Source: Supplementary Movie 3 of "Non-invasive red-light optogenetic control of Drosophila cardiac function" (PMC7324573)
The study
The authors express light-sensitive opsins in the fly heart (UAS-opsin; 24B-GAL4), shine 617 nm red LED light on intact animals at several developmental stages, and image the heart at the same time by optical coherence microscopy (OCM), which is label-free and uses near-infrared light.

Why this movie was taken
It is the late pupal example for the excitatory opsin ReaChR, a red-shifted light-gated cation channel. Late pupae have a dark, pigmented cuticle. Top: grey-scale OCM cross-section through the dorsal side, where the heart tube lies; brightness is back-reflected light, not a fluorescent marker. Scale bars 20 µm. Bottom: a plot drawn as the movie runs, with Dimension-Z (µm; apparently the heart's size along the depth axis) in black against time, 0 to 10 s. Vertical red lines mark the red-light pulses, given as a 5 Hz train with periods without light before and after. OCM was acquired at about 130 frames/s. Pulse width and power for this movie are not stated.

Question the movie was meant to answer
Does the beating of a ReaChR late pupal heart change with red-light pulses, and if so how and when?

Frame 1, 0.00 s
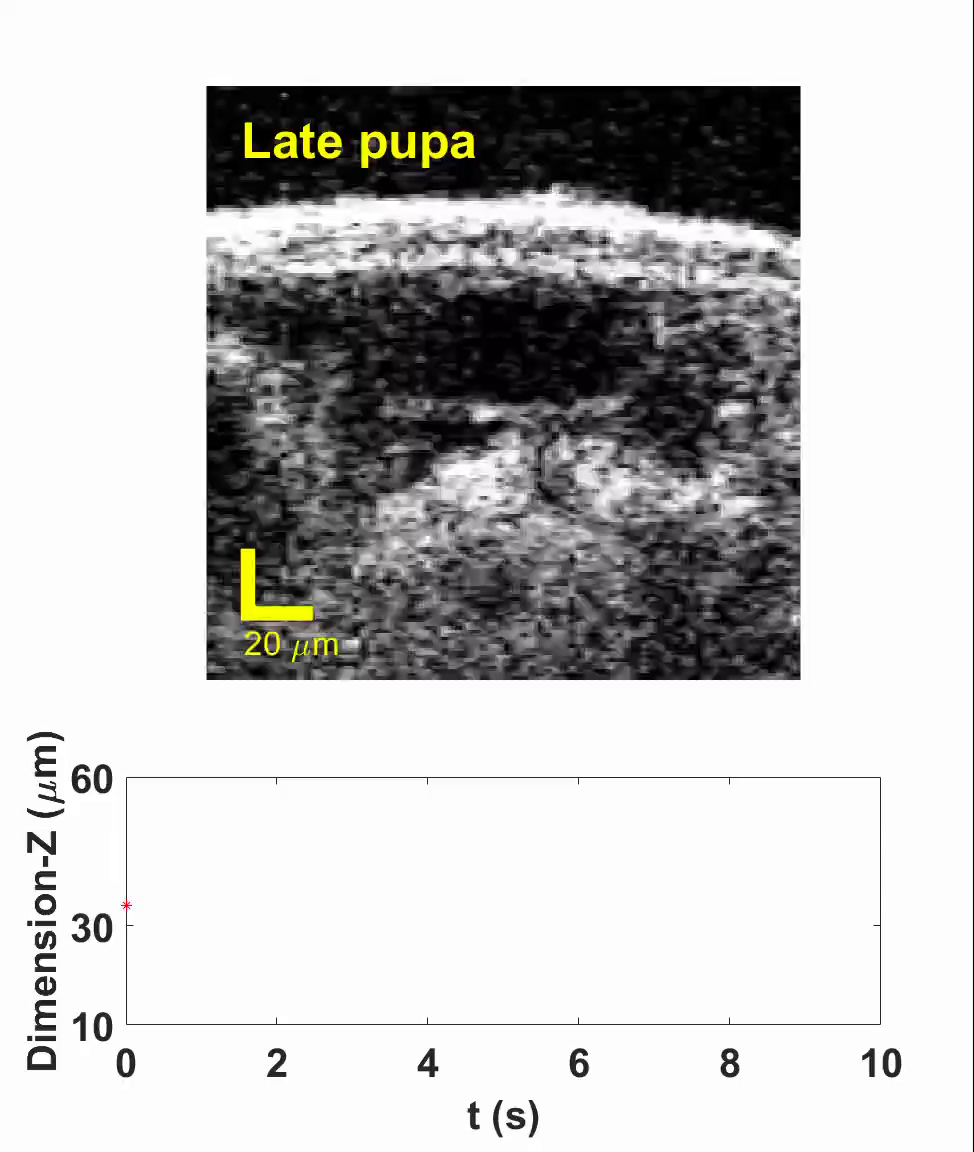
The fly heart is a thin-walled muscular tube that pumps hemolymph through an open circulation, and here it lies just under the dorsal cuticle of a late pupa. The strongly scattering outer band is the cuticle with the epidermis beneath it. Hemolymph scatters little, so the dark space below is most likely the heart lumen, bounded ventrally by a thin reflective wall. The brighter, granular tissue deeper down is probably fat body, though OCM alone cannot identify it.

From other work, the fly heartbeat is myogenic: cardiomyocytes depolarize, calcium enters and is released from internal stores, and the sarcomeres shorten, narrowing the tube. By late pupal life, the larval heart has been largely remodelled into its adult form. ReaChR, driven by 24B-GAL4 in mesoderm and muscle including heart, should pass cations inward under red light and depolarize these cells. The experiment asks whether enough 617 nm light crosses the pigmented cuticle for each pulse to trigger a contraction, so that the 5 Hz train takes over the rhythm.

No pulse is marked yet, so the heart is in its unstimulated state. The lumen is open, with the trace starting near 34 µm, but a single point cannot reveal its phase in the beat or its intrinsic rate.

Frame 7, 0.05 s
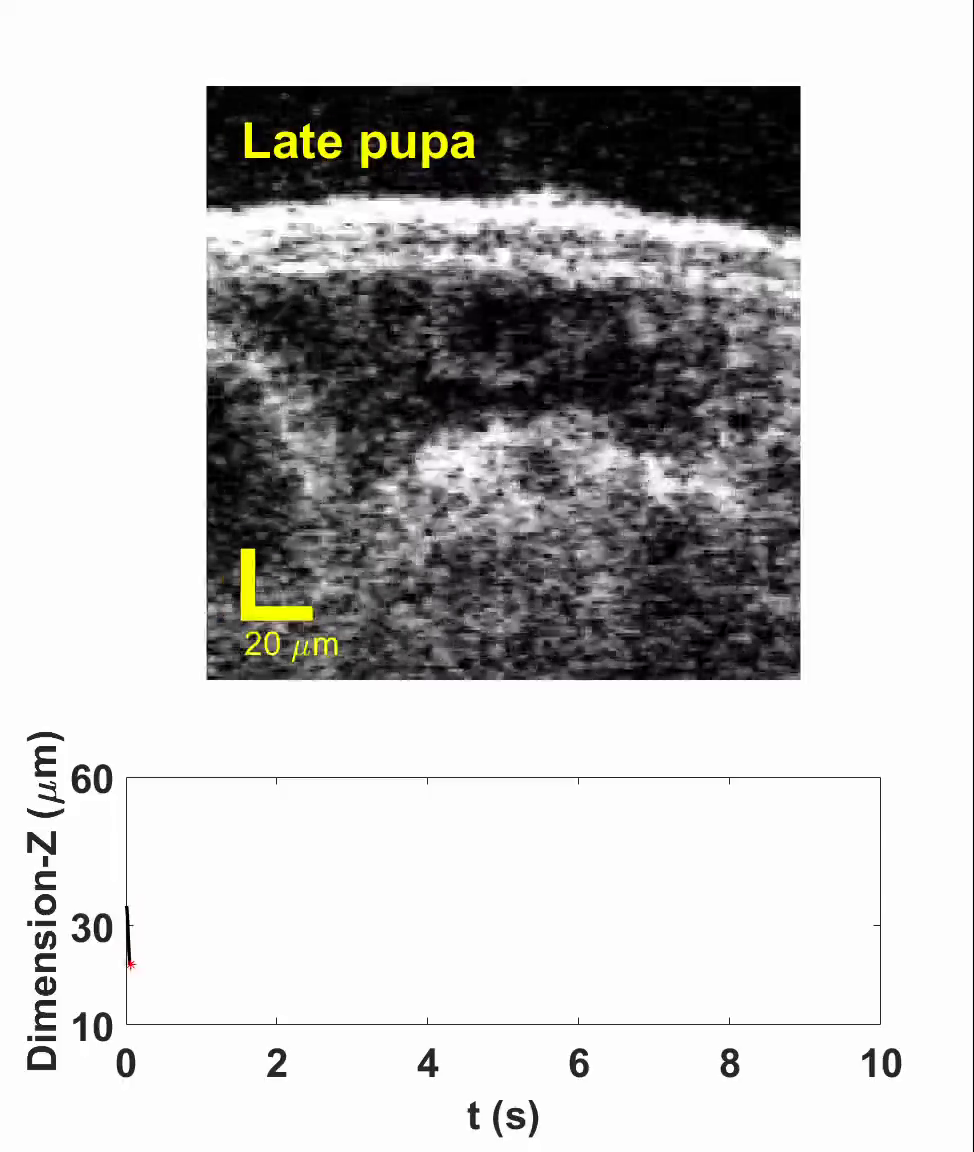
The heart is in systole: its cardiomyocytes are shortening and the tube is collapsing without any light pulse, so this beat comes from the heart's own pacemaker activity. The depth dimension falls from about 34 to 22 µm, roughly a third, in some 50 ms. The lumen narrows from the sides while its ventral wall is drawn up toward the dorsal cuticle, leaving a small, less distinct dark space. The cuticle stays nearly still, so the wall is moving rather than the whole animal.

As the ventral wall lifts, the narrow dark gap beneath it widens into a band above the granular tissue. This is probably hemolymph filling the space left by the shrinking tube, while blood inside is pushed along the heart, although flow itself is not visible here. Which compartment this is stays open: in adult flies a longitudinal muscle layer lies against the ventral heart and, with the alary muscles, forms a diaphragm there (PMC10822924), so the band may lie below that diaphragm rather than in the pericardial space. Calcium-driven sarcomere shortening presumably powers the stroke. The opening point was therefore late diastole or already early contraction, and the trace has not yet turned upward.

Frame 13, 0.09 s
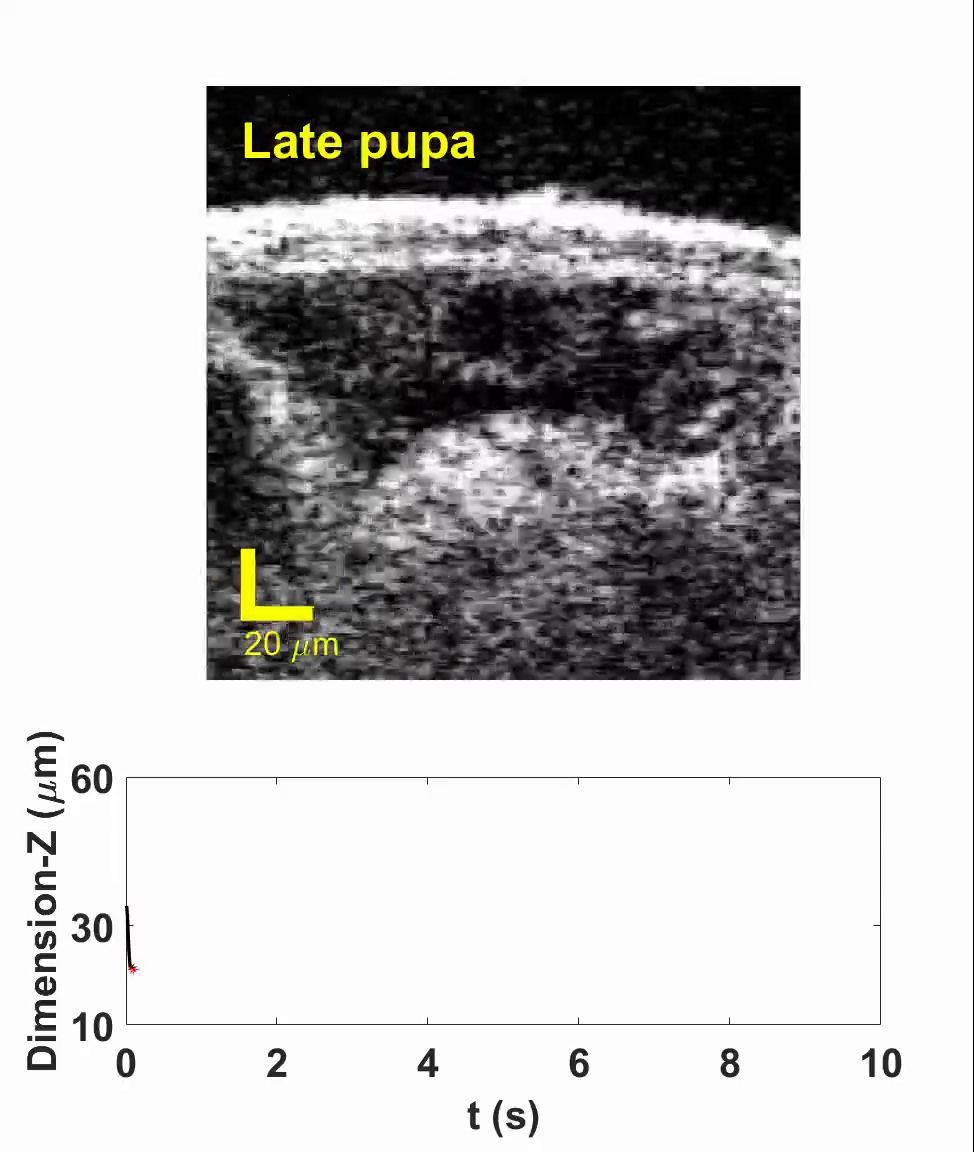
The heart has reached end-systole and is holding its contraction. The fast inward stroke is over: the depth dimension loses only about 1 µm more in 40 ms, settling near 21 µm, after falling some 12 µm in the previous 50 ms. The ventral wall stays drawn up toward the cuticle, with a small dark lumen still open above it, so the tube has not closed completely at this level.

Calcium in the cardiomyocytes is probably still high enough to keep cross-bridges engaged, balancing the elastic pull of the stretched suspensory tissue; relaxation must wait for calcium to be pumped back into the sarcoplasmic reticulum and out of the cell. The dark band below the wall persists, which fits hemolymph collected around the shrunken tube. Tissue beside and beneath the heart keeps shifting slightly, perhaps pulled through its attachments. No light pulse has been given, so this pause belongs to the heart's own beat.

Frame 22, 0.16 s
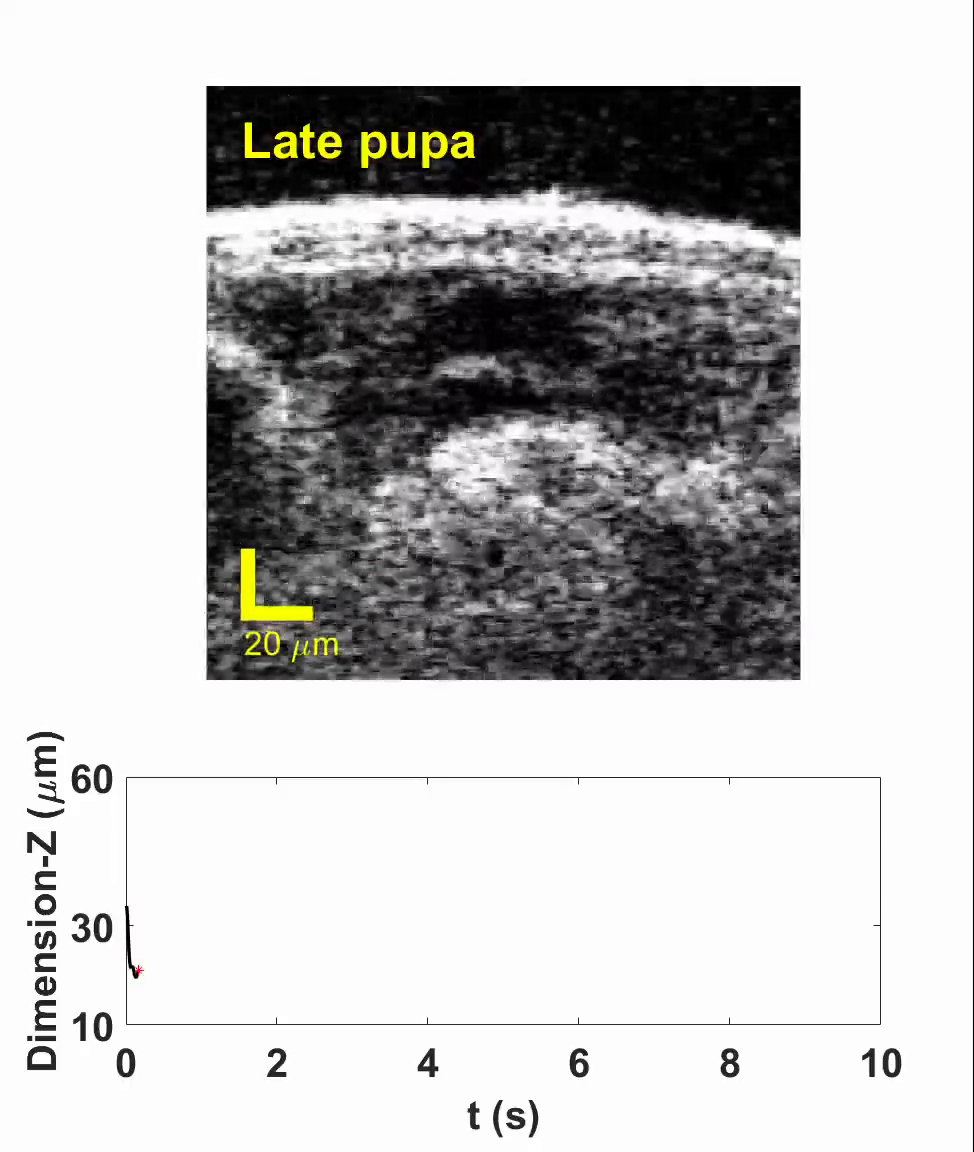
The heart stays shallow, but its lumen has begun to reopen sideways, so the side walls are probably starting to let go while the ventral wall is still held up. The depth dimension slips from about 21 to 19.5 µm near 0.12 s, then creeps back to about 21 µm, a change close to what can be resolved in a speckled image. Over the same interval the dark lumen broadens from roughly 36 to 43 µm, from a small rounded space to a wide, flat one.

The ventral wall remains raised as a thin arc between this lumen and the dark, probably hemolymph-filled gap beneath it, so refilling in depth has not begun. A slight shift through the imaging plane could add to the broadening, since the tissue beside the heart also changes, but the cuticle holds its place.

Fast shortening followed by a slower, uneven release suggests that calcium removal and cross-bridge detachment lag behind activation and may not finish everywhere in the wall at once. With still no light pulse, this is the heart's own exit from systole.

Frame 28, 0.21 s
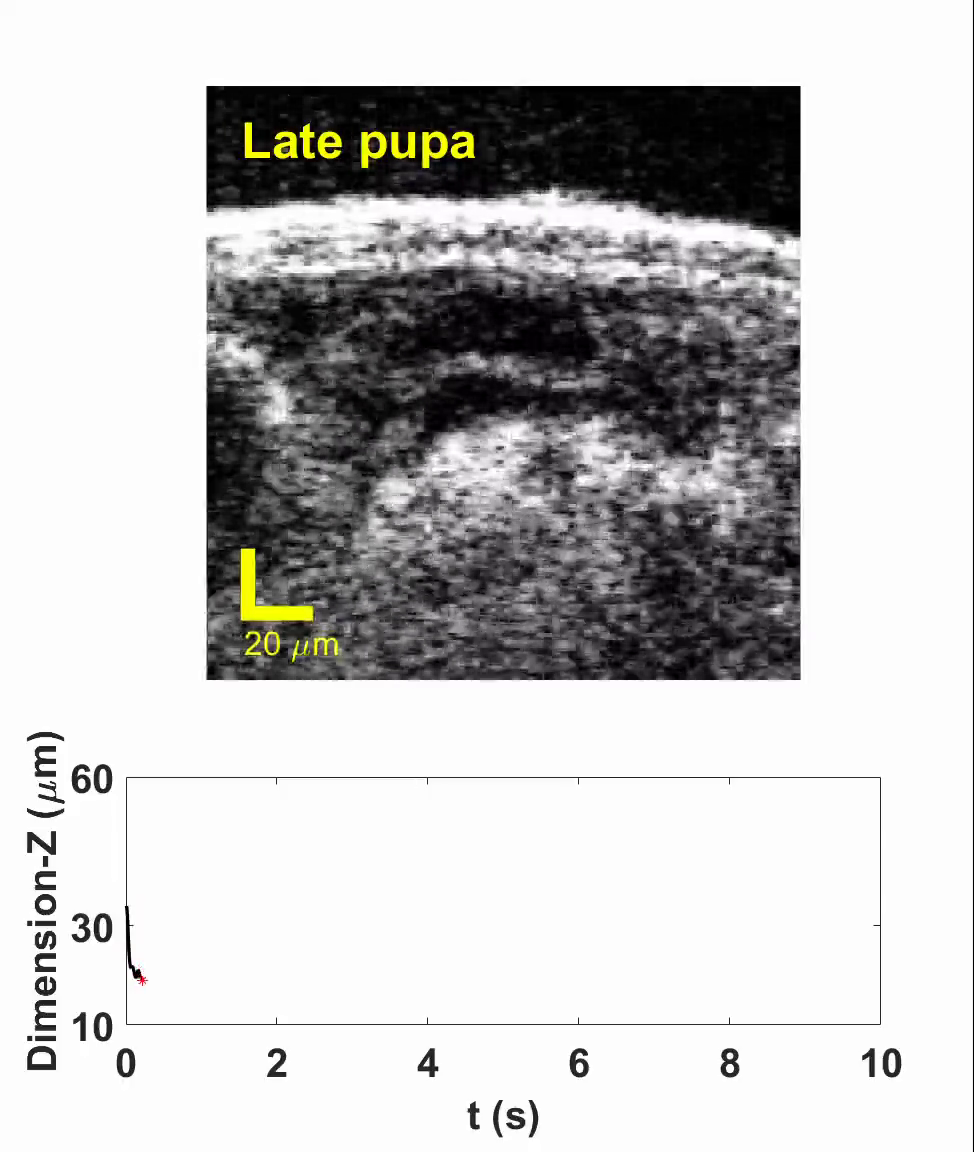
The heart is in late systole as judged by depth, but the tube is already easing open sideways. The depth dimension falls back from about 21 to 19 µm, so the small rise seen earlier was only a fluctuation, and refilling toward the belly has not begun. The ventral wall stays raised as a thin arc, now traceable over more of its width, with the dark, probably hemolymph-filled gap still open beneath it. Above it the lumen is clearly broader and sharper-edged than at the end of the fast stroke, about 44 µm across against 36 µm, though no deeper.

The flat depth trace, now about 0.15 s long, is therefore not a simple hold of the whole ring of muscle. The side walls have probably started to relax, while the ventral wall is still held up, perhaps because calcium there is still high enough to sustain cross-bridge cycling or because its suspension keeps it taut; neither calcium nor tension is measured here. The granular tissue below shifts a little, so some sliding through the imaging plane may contribute. Still no light pulse is marked, so this sequence is spontaneous.

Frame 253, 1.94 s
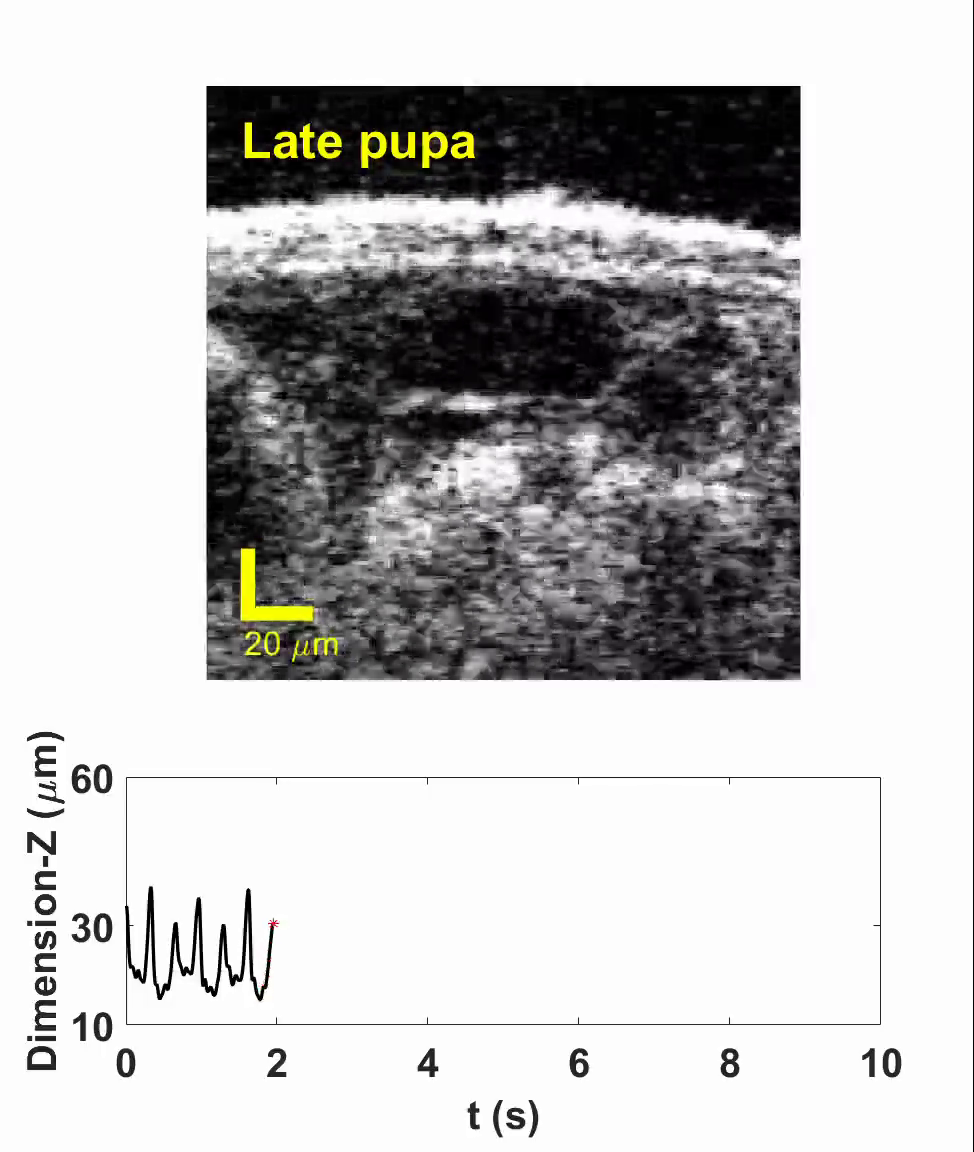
The heart has settled into its own baseline rhythm, still with no clear pulse mark. Five filling peaks since 0.21 s lie about 0.33 s apart, a spontaneous rate near 3 Hz. The tube stays shallow for much of each cycle, but not unchanged: after each fast stroke the lumen is narrowest, then broadens sideways by 10–20 µm while its depth stays low, and only then does the ventral wall drop briefly before the next stroke. There is no resting diastolic plateau.

The timing is regular, but beat size alternates: filling reaches about 38, 30, 36, 30 and 37 µm, and the fuller beats are followed by deeper contractions (about 15–16 versus 18–20 µm). The ventral wall itself is lifted higher in those deep beats. This resembles mechanical alternans, perhaps from alternating calcium release or a stretch-dependent response, although movement through the imaging plane could contribute.

The heart is now refilling, from about 15 to 30 µm in some 0.15 s, fastest in the later part. The ventral wall descends, the lumen widens, and the gap below thins, supporting displaced hemolymph. Elastic recoil probably reopens the tube while blood enters through the ostia. Following a 5 Hz train would require shortening this cycle to 0.2 s.

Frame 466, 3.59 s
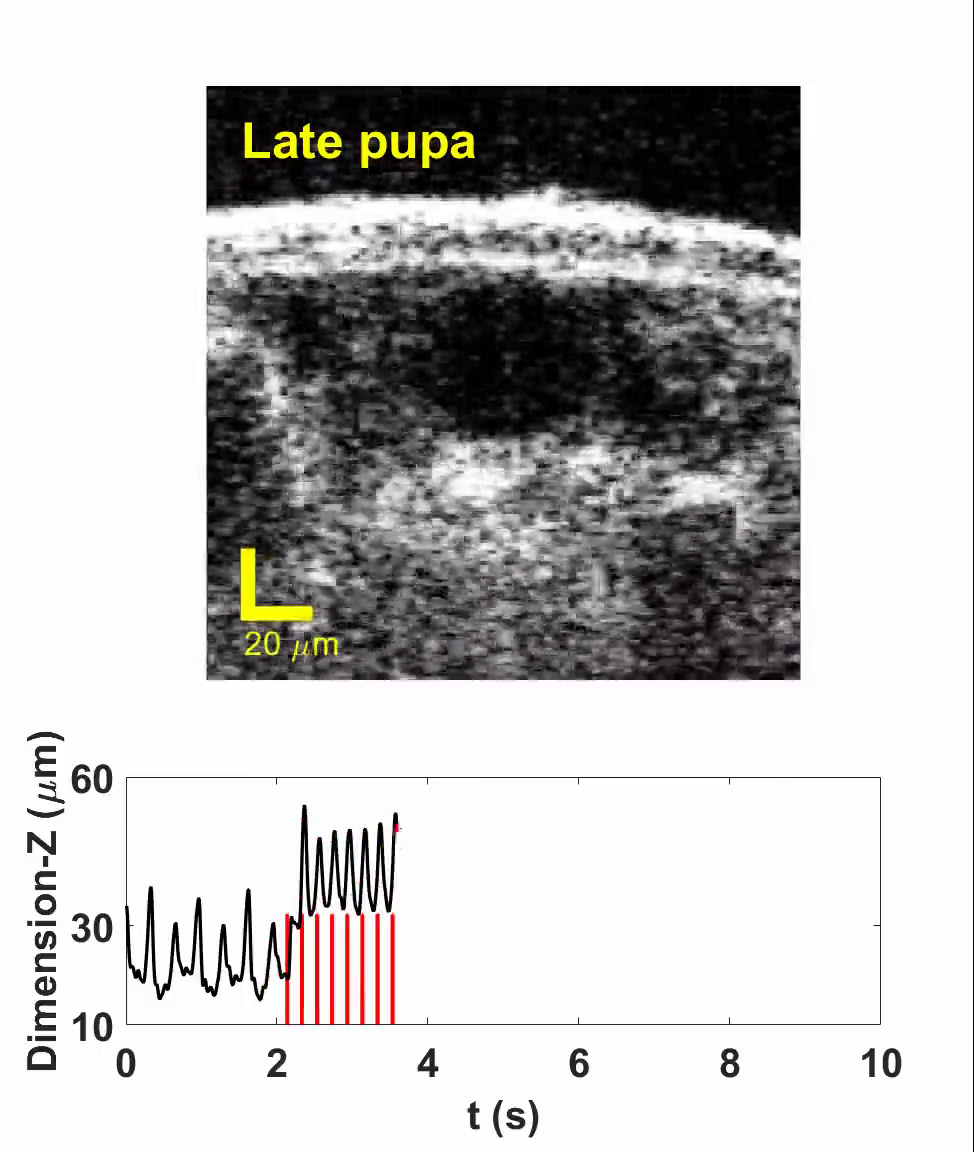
The light train has captured the heartbeat: from the second pulse on, the tube narrows once per pulse at 5 Hz instead of about 3 Hz. ReaChR current probably brings the cardiomyocytes to threshold before their own pacemaker would. The first pulse, arriving in systole, does something different. Some 25–45 ms later the ventral wall drops about 13 µm, roughly twice as fast as in any spontaneous refilling, while the sides draw in, turning a broad, flat lumen into a narrow, rounder one. That is not ordinary filling; cardiac muscle probably contracts while 24B-driven muscle beneath or beside the heart pulls its floor toward the belly. Depth then waits near 30 µm until the second pulse. Thereafter fullest filling comes about 40–50 ms after each pulse, then shortening.

The shallow plateau and alternating beat size are gone. The tube stays deeper throughout, filling to about 48–54 µm and emptying only to about 32–34 µm. The separate wall was not simply lost: it was seen to descend onto the granular tissue, closing the gap, and that tissue's surface now moves with the beat. The cuticle keeps its outline, so the whole animal has not moved up or down, though deep tissue may have slid through the imaging plane. The cause of the raised baseline is thus uncertain; the rate change is firmer evidence.

